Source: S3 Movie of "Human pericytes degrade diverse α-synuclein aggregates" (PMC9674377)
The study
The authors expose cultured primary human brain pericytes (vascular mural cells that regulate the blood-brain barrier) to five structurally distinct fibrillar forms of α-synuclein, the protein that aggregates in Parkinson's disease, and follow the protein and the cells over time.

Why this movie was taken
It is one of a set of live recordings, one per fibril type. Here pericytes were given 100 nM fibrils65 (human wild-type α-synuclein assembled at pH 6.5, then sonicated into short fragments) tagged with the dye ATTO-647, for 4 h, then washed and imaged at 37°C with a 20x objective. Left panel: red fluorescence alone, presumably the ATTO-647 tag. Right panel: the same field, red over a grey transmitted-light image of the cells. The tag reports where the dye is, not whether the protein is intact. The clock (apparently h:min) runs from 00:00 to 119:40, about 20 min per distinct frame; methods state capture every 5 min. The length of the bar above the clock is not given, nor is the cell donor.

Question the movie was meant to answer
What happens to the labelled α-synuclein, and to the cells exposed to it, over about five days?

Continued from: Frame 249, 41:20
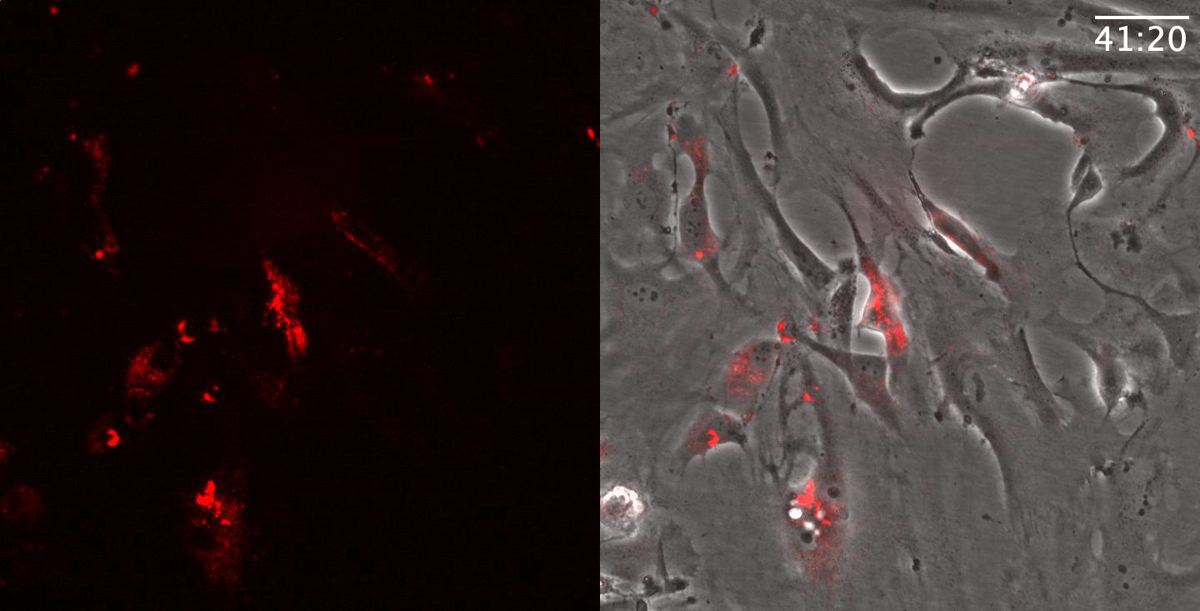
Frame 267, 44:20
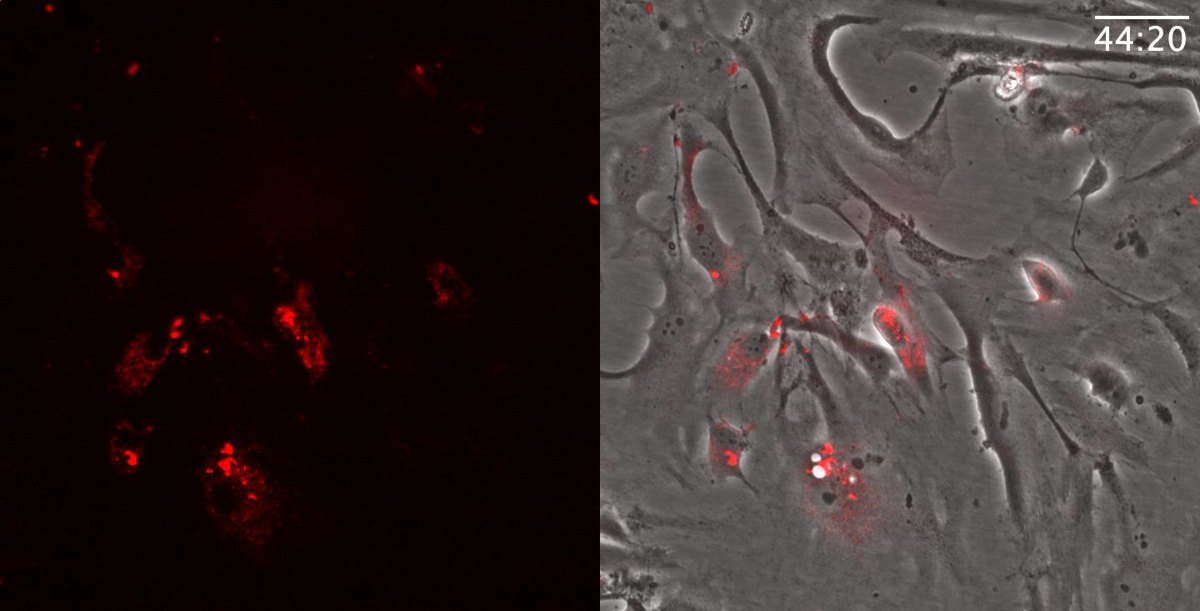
The heaviest-loaded pericyte loses its upper anchor, supporting the earlier guess that adhesions held it stretched. Its upper end draws into a taut tail while the body bulges with a bright edge by 43:20. The tail is gone by 44:00, leaving a shorter cell that keeps its dense puncta; faint tag near the former attachment could be a remnant or a neighbour's vesicles.

Its faintly labelled neighbour releases sooner: the spindle shortens into a compact body by 42:00, moves away, and starts to fan out on one side by 44:20, so its line of puncta becomes a small cluster.

Weakly labelled cells partly counter the gaps: thin sheets spread into the large opening from about 43:20, while new gaps open elsewhere.

In the lower chain, the cell with the bright bodies widens and spreads its puncta around its nucleus. The horseshoe compacts as its host retracts, leaving spiky edges. Redistribution explains these changes without requiring clearance.

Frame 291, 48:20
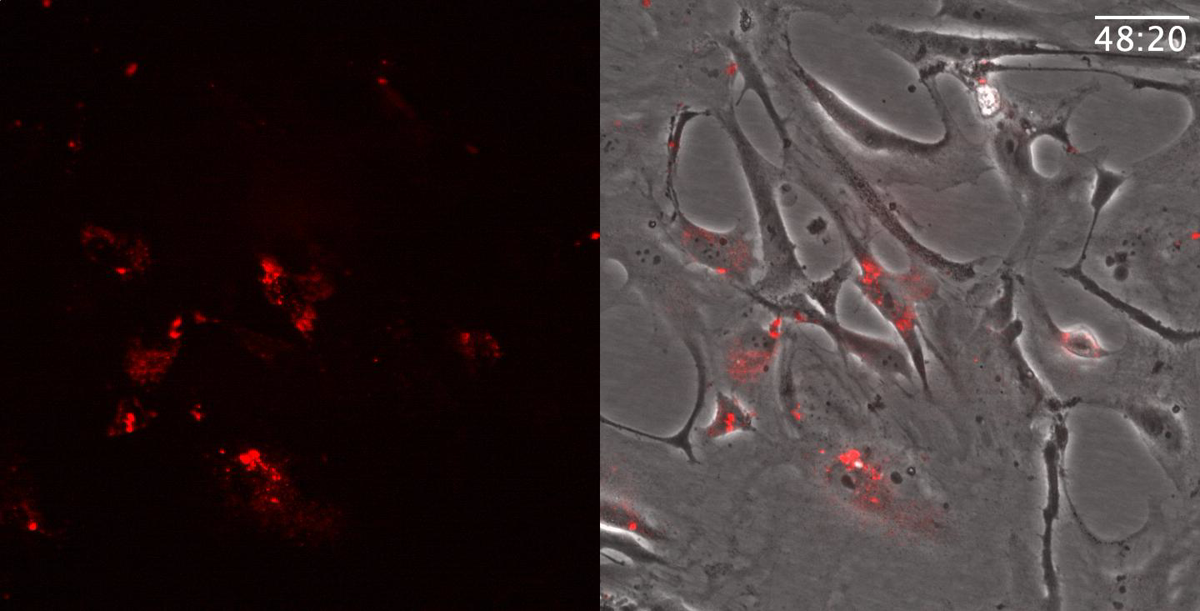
The heaviest-loaded pericyte re-spreads once more, now as a stretched strip. Its raised, bright-edged bulge flattens by about 45:40 as a triangular gap opens beside it. By 48:20 its puncta have separated into clusters toward both ends, joined by a sparser line. Vesicles were probably redistributed as the cell elongated; a hazier patch alongside may be an overlapping cell or a thin flap of the same one.

Its faintly labelled neighbour does the reverse, migrating away and contracting from a fan into a haloed, nearly round body by 47:00, with tag around an unlabelled centre, then becoming lens-shaped. The upper ringed pericyte draws its column of puncta into a compact body by 47:00, leaving a thin cord along the gap.

In the lower chain, the bright bodies shrink and fade mainly after 45:40 while the tag persists, so they are probably distinct from the fibril cargo; flattening or focus could contribute. New gaps continue to open. Signal appearing at the field edge by 47:00 accompanies an incoming cell, so it need not mean new uptake.

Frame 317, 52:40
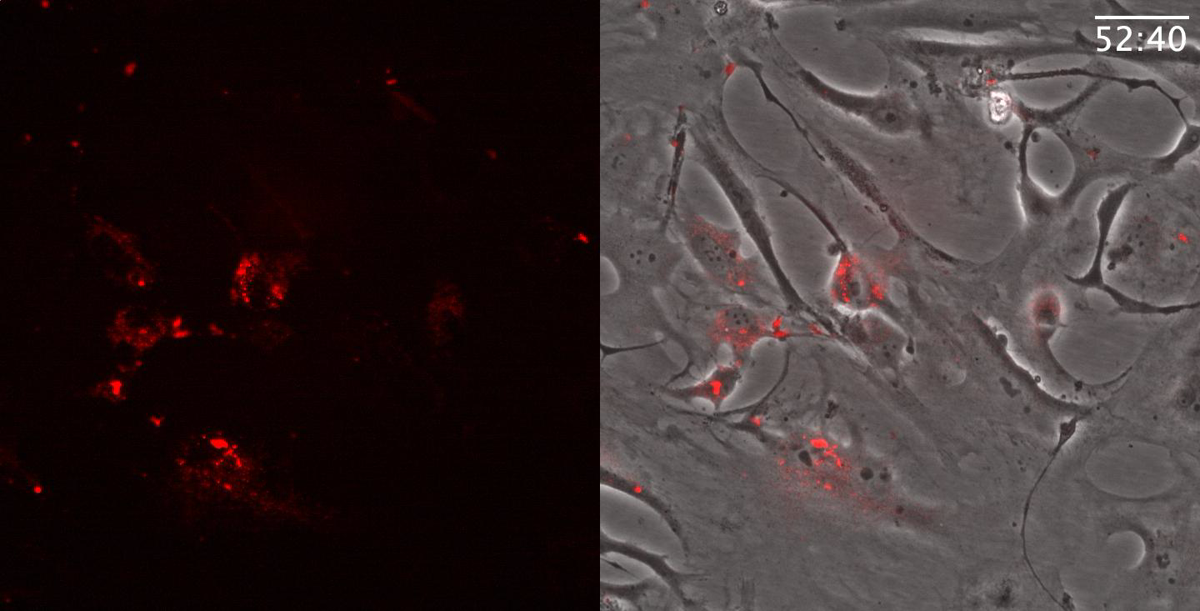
The heaviest-loaded pericyte is now losing tag while it passes through another spread-and-contract cycle. Its total signal was roughly steady until about 39:00 and is about two fifths lower by 52:40, in spread and contracted shapes alike, so redistribution alone no longer explains the dimming. Degradation, release or transfer could each contribute. Its two clusters open around one unlabelled nucleus by 50:40, which favours the earlier hazier patch being mostly part of this cell. A tapered extension pulls part of the ring upward through 52:00; by 52:40 the cargo has drawn back into a compact, bright-edged body, probably because an adhesion yielded to actomyosin tension.

Its faintly labelled neighbour begins to relax after 50:40: its lens broadens, its halo weakens and its tag becomes diffuse and dim. Spreading or defocus could explain this without degradation.

In the lower chain, the middle cell stretches toward the adjoining clumps, then spreads its puncta around a nucleus by 52:00. The horseshoe's host contracts and moves toward it as a gap opens between their processes; the cargo stays bunched. Farther away, a thick, little-labelled cord thins to a thread, mostly from 50:40 to 52:00, while its neighbouring gap becomes indistinct, probably covered by a thin sheet.

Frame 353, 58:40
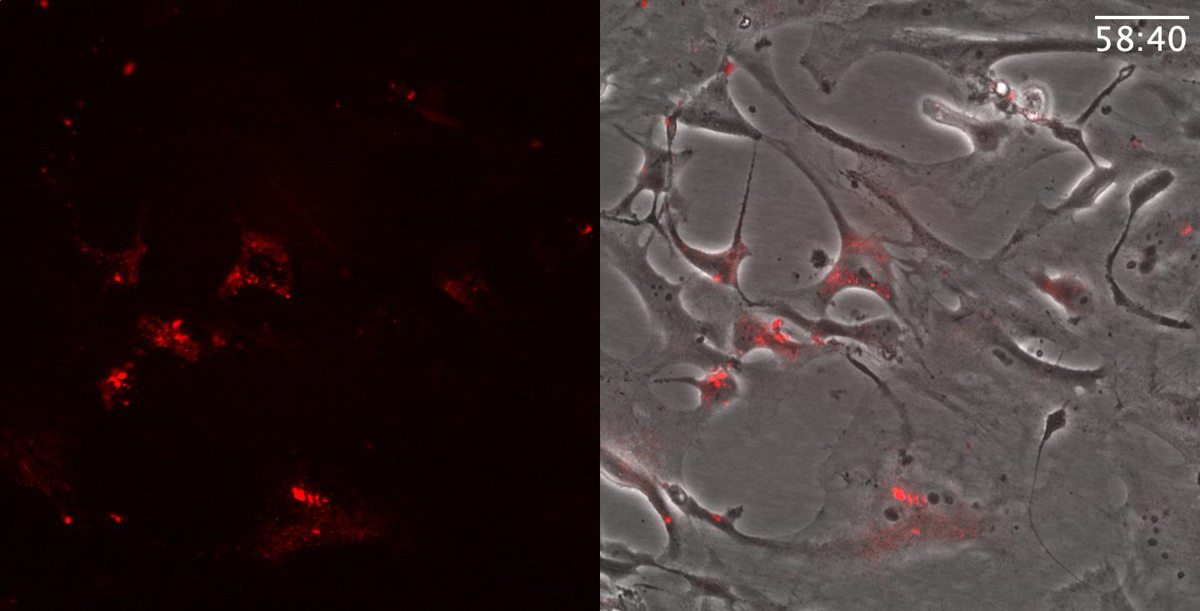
The heaviest-loaded pericyte contracts to its tightest at 53:20, then relaxes and flattens again. Its bright edge fades by 54:40, and it spreads into a broad triangle with puncta around an unlabelled nucleus, anchored by an upper extension while its lower edge curves around a gap. Its total tag has now fallen to about half of the level before 39:00. The faintly labelled neighbour becomes spindle-like around 57:40, then shortens; its diffuse haze condenses into clearer puncta, which argues that its earlier dimming was not clearance.

Beneath the loaded cell, a granular, little-labelled body breaks into scattered dark granules by 54:20, with refractile beads by 55:20, probably a death not tied to heavy load. A club-ended process beside it lets go at the same time.

A large gap opens through the lower chain, mainly between 53:40 and 55:40, probably as adhesions yield to tension. The lower cell moves away with its large clumps and dark bodies. A separate clump instead travels along the gap's receding border, apparently inside or on a thin process. After 56:40 the gap's far edge blurs, suggesting a thin sheet is re-covering it. The middle chain cell stays stretched until 57:40, then compacts, drawing its clumps together. Another loaded pericyte above it retracts, trailing a taut thread.

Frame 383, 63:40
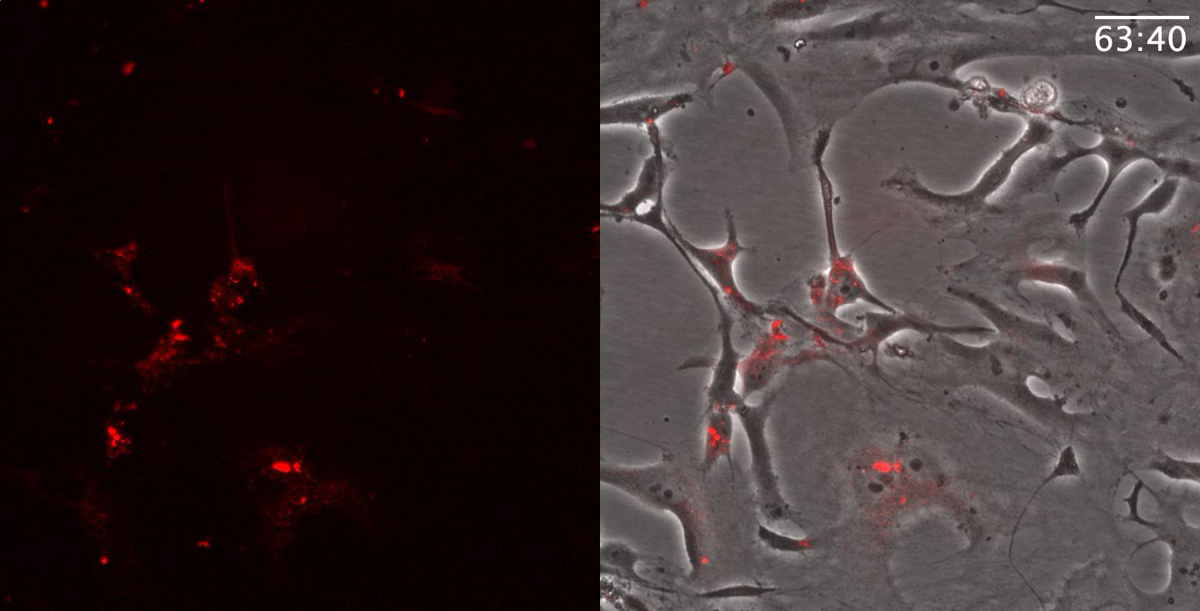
The tension in the pericyte network is now breaking its anchors and emptying substrate, while some cells move into earlier openings. Beside the chain, a broad, unlabelled cell collapses into a taut cord as a large gap opens, mostly between 59:20 and 60:20, so heavy cargo is not needed for retraction. The thread trailing from the loaded cell above the chain is gone by 59:20, probably released or retracted.

The heaviest-loaded pericyte reverses again: its triangle narrows from about 61:20 into a compact body with a long, thin process, as gaps widen on both sides. Most remaining puncta stay around the nucleus, with only faint tag along the process. Contraction no longer restores its brightness: its total tag is down to about two fifths of the level before 39:00.

A flat, little-labelled process spreads into the lower-chain gap from 61:20 and thickens into a column. Puncta line its junction with the clump-bearing cell; transfer is possible there but not shown. The clump on the receding border travels in a slim body that detaches and shortens, probably a small cell or a severed process. Clumps elsewhere pack together without obvious clearance.

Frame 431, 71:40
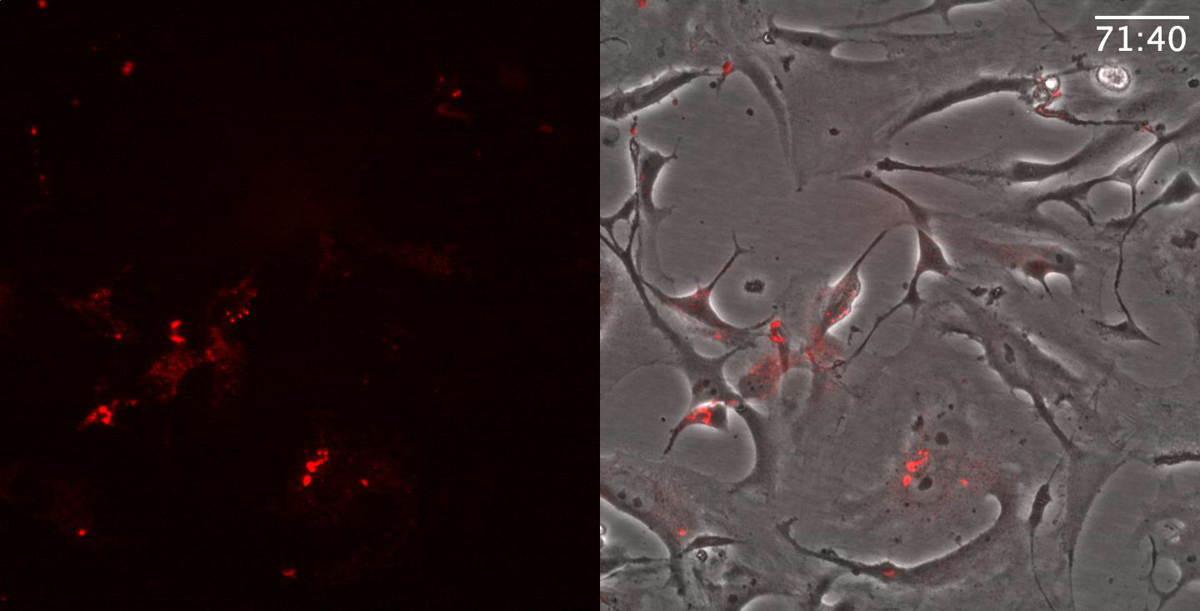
The pericytes are trading old anchors for new ones, and the substrate they vacate is being re-covered. The heaviest-loaded cell loses its long upper process: its club-shaped tip slips free after 65:00 and withdraws gradually, then is gone by about 70:40, with a refractile knob, probably recoiled membrane, at that end of the cell. A second process, already reaching sideways, becomes the new anchor by 71:40. The puncta left in the body are now few, and its total tag is only about three tenths of the level before 39:00. The middle chain cell's tag holds roughly steady over the same period, so bleaching or focus cannot explain the loss and clearance probably differs between cells. Its weakly labelled neighbour swings upright, spreads along the gap and is then stretched into long, thin arms.

Below the chain, a gap opens beside the clump-bearing cell by 66:20, then a flat sheet fills most of it between 67:40 and 70:20. The large clumps regroup beside the dark bodies, while fine puncta follow the gap's curved far rim, suggesting overlapping cells or separate vesicle pools. The slim clump-bearing body lengthens within a crescent along this rim, favouring a living cell over a severed process.

A granular rounded body with little tag persists above, suggesting death without a clear link to load.

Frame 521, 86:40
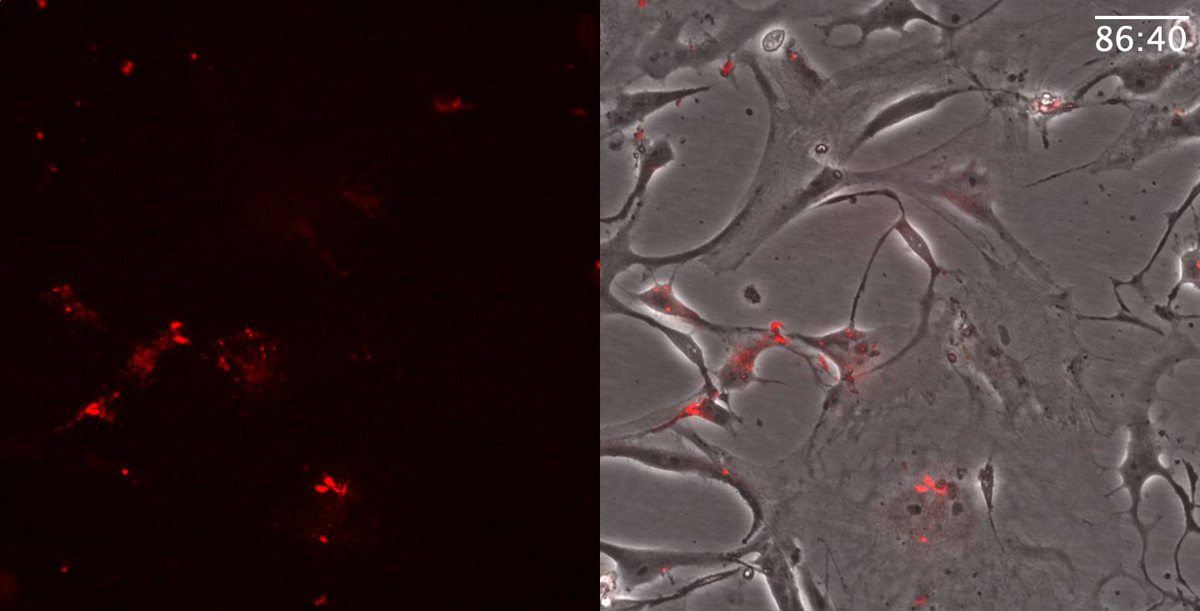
The pericytes keep resealing vacated substrate. The clump-bearing cell spreads over the crescent gap below it, largely closed by 79:20, and the slim cell on that rim is no longer distinguishable. Large clumps remain beside the dark bodies, with fine puncta around them. These bodies could be nuclei, nucleoli or droplets. In the upper field, a thin sheet covers part of the large opening, mainly after 81:40, while new gaps split the chain on its far side.

Loaded cells still contract and relax. The once heaviest-loaded cell, now marked only by scattered puncta, loses its refractile knob by about 77:20, narrows into a dark column by 79:00, then fans out by 86:40 on a fine tether. It re-spreads around a nucleus without fragmenting, so the knob was probably recoiled membrane and the cell has survived while losing most of its tag. A diffusely tagged cell bunches up until about 81:40, then flattens and dims, as spreading predicts.

The refractile, partly tagged granules farther away are remains from the pericyte that collapsed by 28:20. A weakly labelled cell rounds up near the upper edge; contraction, division or distress could explain it.

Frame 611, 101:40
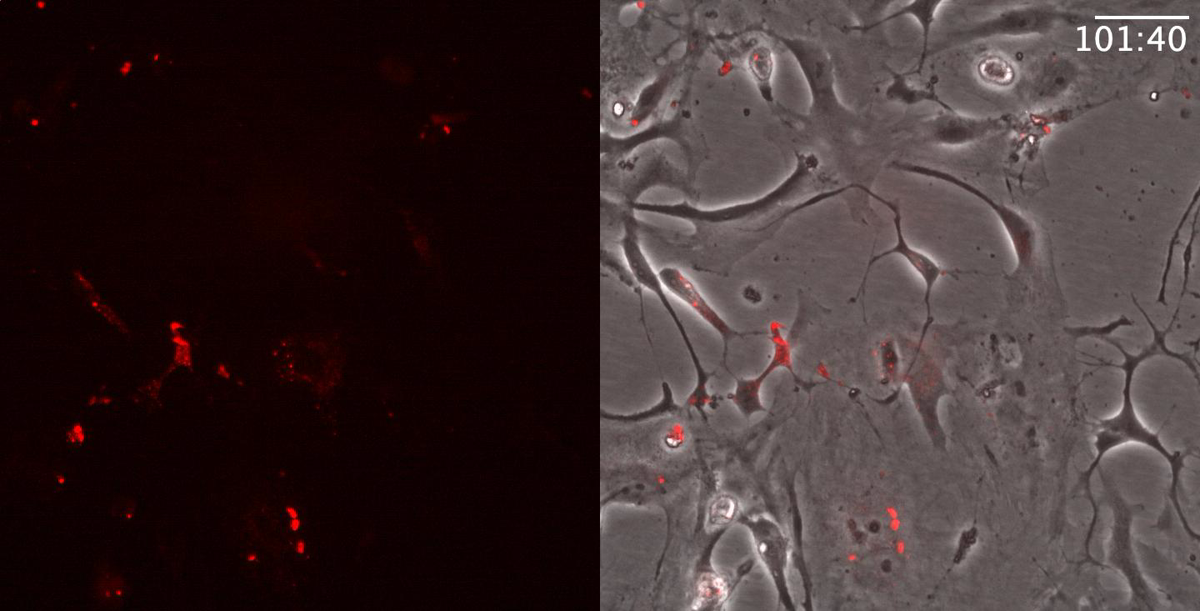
A heavily loaded pericyte at the lower end of the central group now appears to die. It keeps its dense cargo through 91:40, turns brightly refractile by 94:00, then breaks from its long process and shrinks to a small bead by 96:40–99:20. Its tag stays concentrated in the remains, with a few fragments beside it. Fibril toxicity is possible but unproven, because pericytes with little tag also round up; one has stayed haloed from 91:40, too long for ordinary mitosis.

Its neighbour encircles a gap by 89:20, then one side of the ring releases by 91:40. By 101:40 most of this cell's tag is crowded beside a large clump that has hardly moved since about 43:00 while cells stretched and contracted around it, so it is perhaps fixed at an adhesion point. The cell with scattered puncta contracts and loses its tether, while a flat, diffusely tagged cell separates from beneath it, so the earlier fan probably combined two cells. On its own, this once heaviest-loaded cell now holds only about a tenth of its signal before 39:00, yet it stays attached.

The broad cell's clumps rearrange into a row and persist; its fine haze fades, through clearance, clustering or flattening.

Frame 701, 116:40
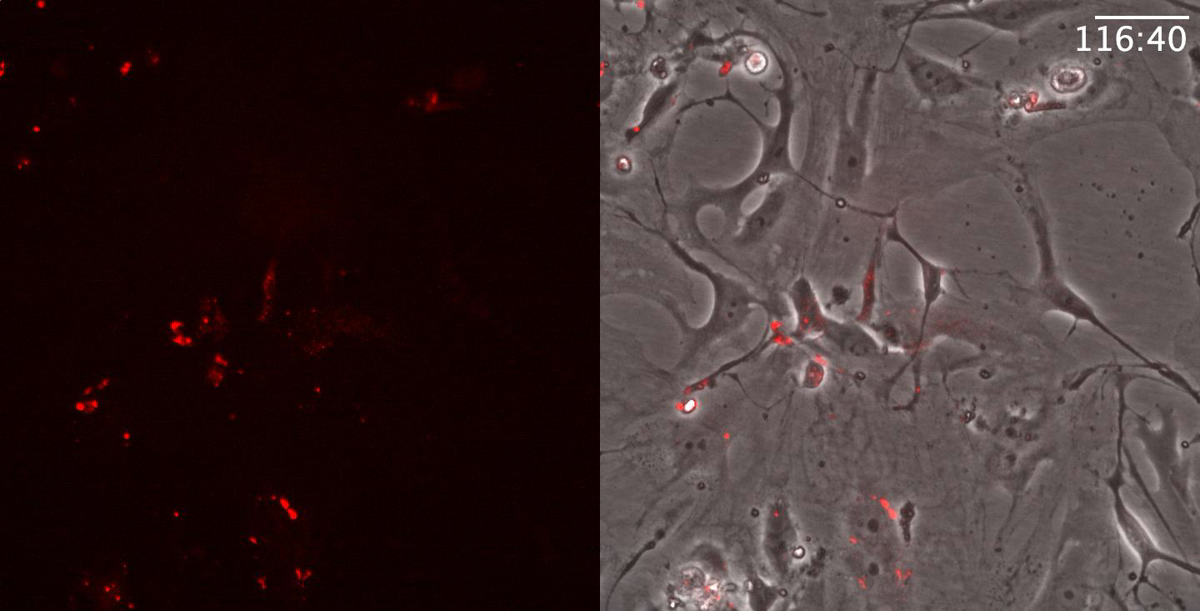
The central cargo now separates from at least one likely host. What looked like one contracted pericyte resolves into two from about 104:00 to 111:40: a diffusely tagged cell pulls sideways and becomes a slim spindle, while a compact, bright-edged body settles below. The large clump barely moves and lies clear of the compact body by 116:40, strengthening the idea that it is fixed to an anchored process, a remnant or the substrate. The earlier note probably treated two overlapping cells as one.

The loaded spindle nearby contracts, rounds by 109:20 and migrates to the clump by 111:40, keeping its own puncta. It may be in contact, but uptake or exchange is not shown.

The dead bead keeps its tag, with no evident engulfment. The lower haloed pericyte loses its halo by 104:00; re-spreading and collapse are hard to separate. Thin sheets re-cover lower gaps, mostly by 111:40, so migration and spreading persist. In the broad cell, the row of clumps scatters after 111:40 without clear clearance.

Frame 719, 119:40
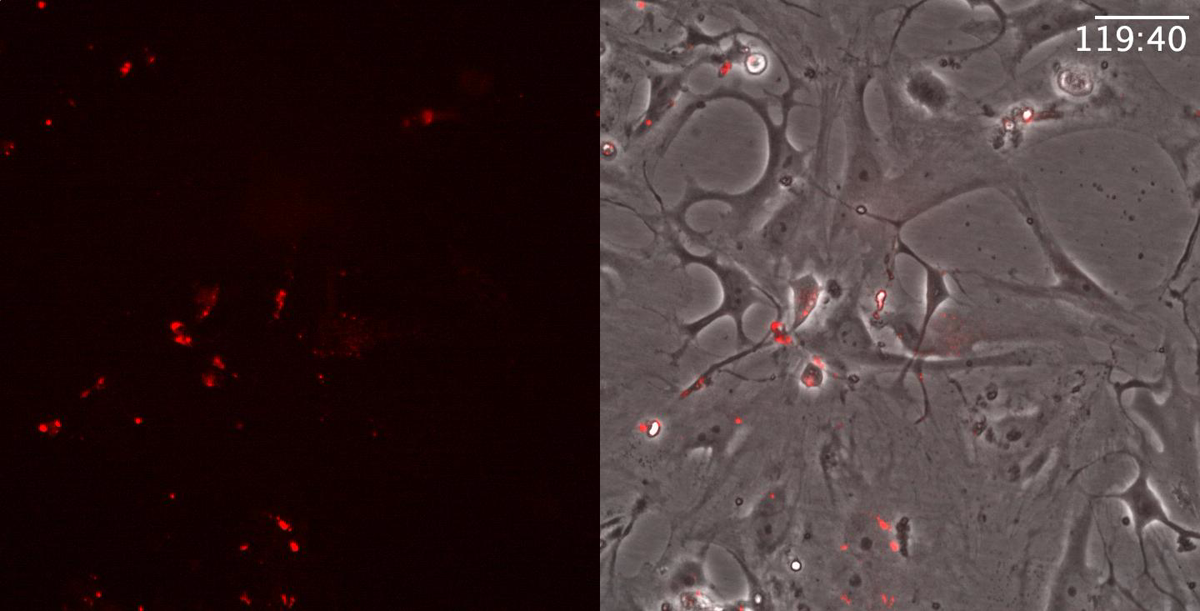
The slim tagged spindle that had separated from the central group collapses, probably dying. It stays stretched through 118:40, then its body shrinks into a small refractile knob by 119:20, with a beaded thread above it at 119:40. Loss of anchorage under tension could also start this, and the movie ends too soon to exclude recovery. Its tag condenses with it rather than vanishing.

The dead bead drifts away from the neighbouring process after 117:40, carrying its own tag, while puncta remain in the process: dying cells can split cargo between remains and surviving cell parts. The large central clump again barely moves. Weakly labelled pericytes still extend arms around gaps, and one beside the collapsed spindle sends out a long process.

After five days, the field holds about a third of its starting signal, mainly as clumps and sparse puncta. One loaded cell leaving the field accounts for only part of that fall, so the fine, dispersed tag has largely been cleared, released or transferred, while coarse clumps resist. Some loaded cells die, but without unexposed cells here, fibril toxicity remains unproven.

